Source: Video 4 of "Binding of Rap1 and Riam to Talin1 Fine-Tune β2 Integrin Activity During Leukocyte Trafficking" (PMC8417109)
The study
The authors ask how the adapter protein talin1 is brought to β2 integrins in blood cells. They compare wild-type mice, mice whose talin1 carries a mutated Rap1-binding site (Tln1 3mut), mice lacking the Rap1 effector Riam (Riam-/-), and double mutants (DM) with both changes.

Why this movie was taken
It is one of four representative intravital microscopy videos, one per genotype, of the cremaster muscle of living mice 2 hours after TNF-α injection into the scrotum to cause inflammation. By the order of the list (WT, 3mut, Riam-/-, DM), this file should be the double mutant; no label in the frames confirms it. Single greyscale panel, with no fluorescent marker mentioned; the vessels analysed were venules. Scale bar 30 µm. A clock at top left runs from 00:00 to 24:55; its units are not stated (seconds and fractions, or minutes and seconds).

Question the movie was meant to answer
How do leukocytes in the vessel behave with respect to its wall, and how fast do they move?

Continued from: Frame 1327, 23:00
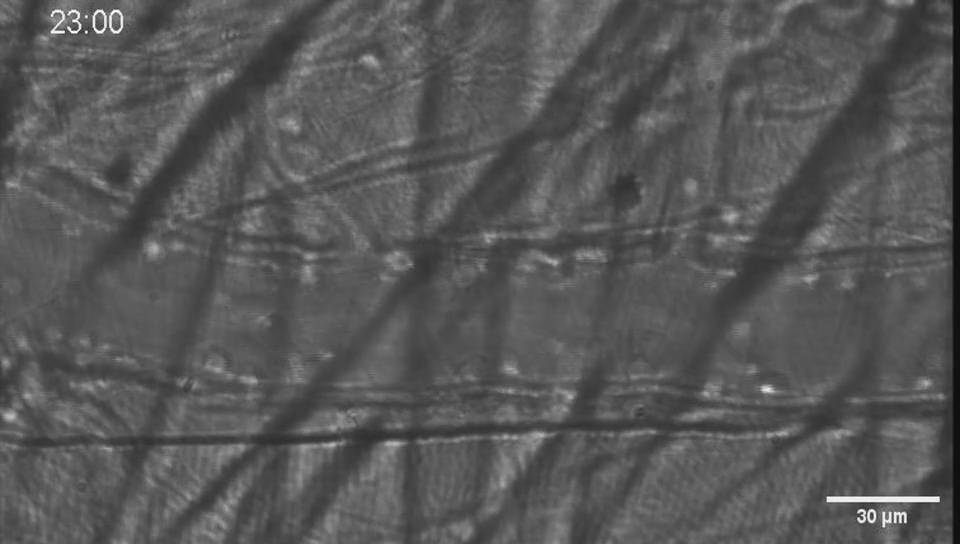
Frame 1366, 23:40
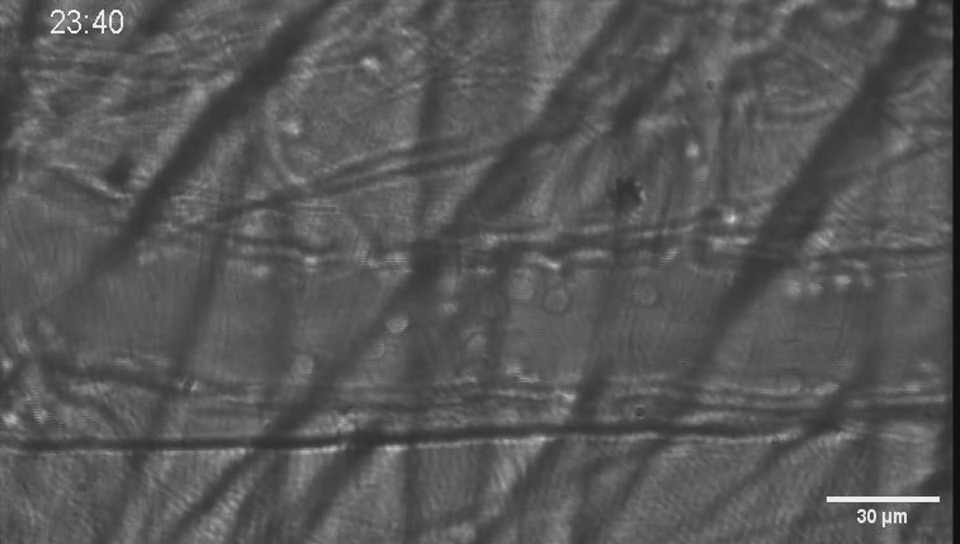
Leukocytes clear from the wall opposite the branches by rolling away, so contact there again fails to become arrest. One rounded cell on its upstream stretch advances about 7–8 µm between 23:00 and 23:12, roughly 13–17 µm/s if each clock step is 0.04 s, while the adjacent wall stays fixed. By 23:22 few cells remain in profile there; fresh rounded cells then appear over the mid-vessel lumen, probably rolling slightly off the focal plane.

On the branched wall beyond the second branch, grip lasts longer. A rounded cell seen there at 23:00 is still there at 23:40, having crept only about 9 µm in 1.6 s (5–6 µm/s). A neighbour ahead of it almost stalls for about a second before moving on. Such stop-and-go motion suggests bonds that form and then fail, as weak β2 engagement or clustered selectin bonds could produce. In the second branch, leukocytes travel away from the venule in succession rather than lodging.

The profile between the branches persists, perhaps one or two adherent cells or wall. Sustained rolling without accumulation remains compatible with weak talin1-dependent β2 adhesion.

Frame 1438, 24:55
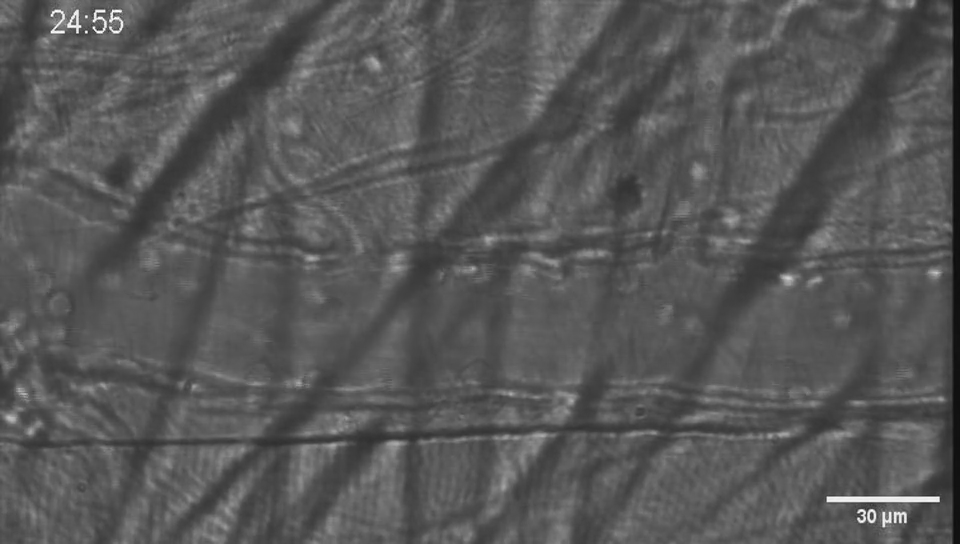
At the last frame, leukocytes are still being captured, rolling and leaving, and no adherent layer has built up on this inflamed endothelium. The outlined group over mid-vessel lumen disperses after 24:05, while an outlined cell enters at the upstream end and advances about 5 µm between 24:43 and 24:55. The sharper walls show that focus shifted toward the midplane, which probably exaggerates the clearing of the lumen.

Beyond the second branch, two neighbours on the branched wall creep about 2–3 µm between 24:18 and 24:30 (roughly 4–6 µm/s at 0.04 s per clock step), probably held by more selectin bonds or residual β2 grip. By 24:55 the row has different spacing, so slow rolling again did not become proven arrest. The bodies in the second branch are leukocytes leaving the venule, and the comb-edged one near its mouth is moving.

The profile between the branches remains, probably one or two adherent cells, though endothelium is possible. On this time base the whole movie lasts about one minute, and cells that could be followed rolled at a median near 16 µm/s, most between 6 and 30. Preserved capture with sparse arrest fits impaired talin1 recruitment to β2 integrins, without showing it.

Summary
In TNF-α-inflamed venules, endothelial selectins capture leukocytes from flowing blood. Chemokines then activate β2 integrins through Rap1, Riam and talin1, so that cells slow and stop on ICAM-1. Here the capture and rolling steps appear to work throughout, while arrest remains sparse.

The vessel is perfused at 00:00, with only scattered leukocytes at its wall. Cells roll from the first branch toward the second and are replaced within seconds. The second branch carries some of them away from the venule in single file, so it is an outflow, not a tributary. From about 09:15 to 11:38 a row on the branched wall beyond it creeps along. About five cells bunch on the opposite wall at 16:29 and have rolled off by about 18:00. From 16:33 one leukocyte brakes at the first branch's downstream lip and stays nearly still until about 20:40, when it is lost against a muscle fibre. Cells roll along both walls at 22:50–23:40, some with brief stalls.

At 24:55 no adherent layer has formed. Changes in focus make some of these waves look larger than they are. Failure of contact to become grip fits weak talin1 recruitment, which the movie does not show directly.

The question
Most leukocytes contact the wall, roll downstream and leave. Firm arrest is rare: a pair of profiles between the branches stays in place while slowly changing shape, and one cell nearly stops at the first branch. The profiles may be adherent cells or endothelium.

Speed can be given if each clock step is one video frame, about 0.04 s, which makes the movie about a minute long. The clock counts 25 steps for every 24 frames, and rolling cells are displaced between the two interlaced fields of one frame, which excludes steps of a second. Followed cells then roll at a median near 16 µm/s, most between 6 and 30; slow ones on the branched wall manage 3–8. The exact factor rests on a 25-frame-per-second recording.

With the same tracking and time base, in shorter matched samples, moving cells had medians of about 14 µm/s here, 3 µm/s in Video 1 (wild type by list order) and 2 µm/s in Video 3 (Riam-/-). The other two had fewer tracks, 17 and 33 against 106. This agrees with reported faster rolling and lower adhesion in double mutants (PMC9266208), but one vessel per genotype, with flow unmeasured, cannot establish the cause.

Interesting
Neighbouring leukocytes roll at very different speeds (12:00–12:13, 22:50–23:00). They may differ in selectin ligands, subset or residual β2 activation, or in depth and local flow. I am confident of the spread, but not its cause. Tracking Ly6G-labelled cells with and without β2- or E-selectin-blocking antibody would test this.

Leukocytes slow along both walls just beyond the second branch, and those on the opposite wall speed up again further on. Diverted flow, a patch of selectin or chemokine, or crowding could explain it; diversion alone seems insufficient because many cells over the lumen there stay fast. The slowing is fairly certain. Tracer beads for flow and labelled antibody for E-selectin and ICAM-1 in the same vessel would test the causes.

A rounded body just outside the second branch stays in place from 00:00 to 24:55. It could be a resident macrophage, mast cell or pericyte, or a leukocyte that emigrated earlier; no crossing was seen. Its persistence is fairly certain, but its identity is unknown. Labelling Ly6G, CD206, avidin-binding mast cells and NG2, with imaging from before TNF-α, would distinguish them.

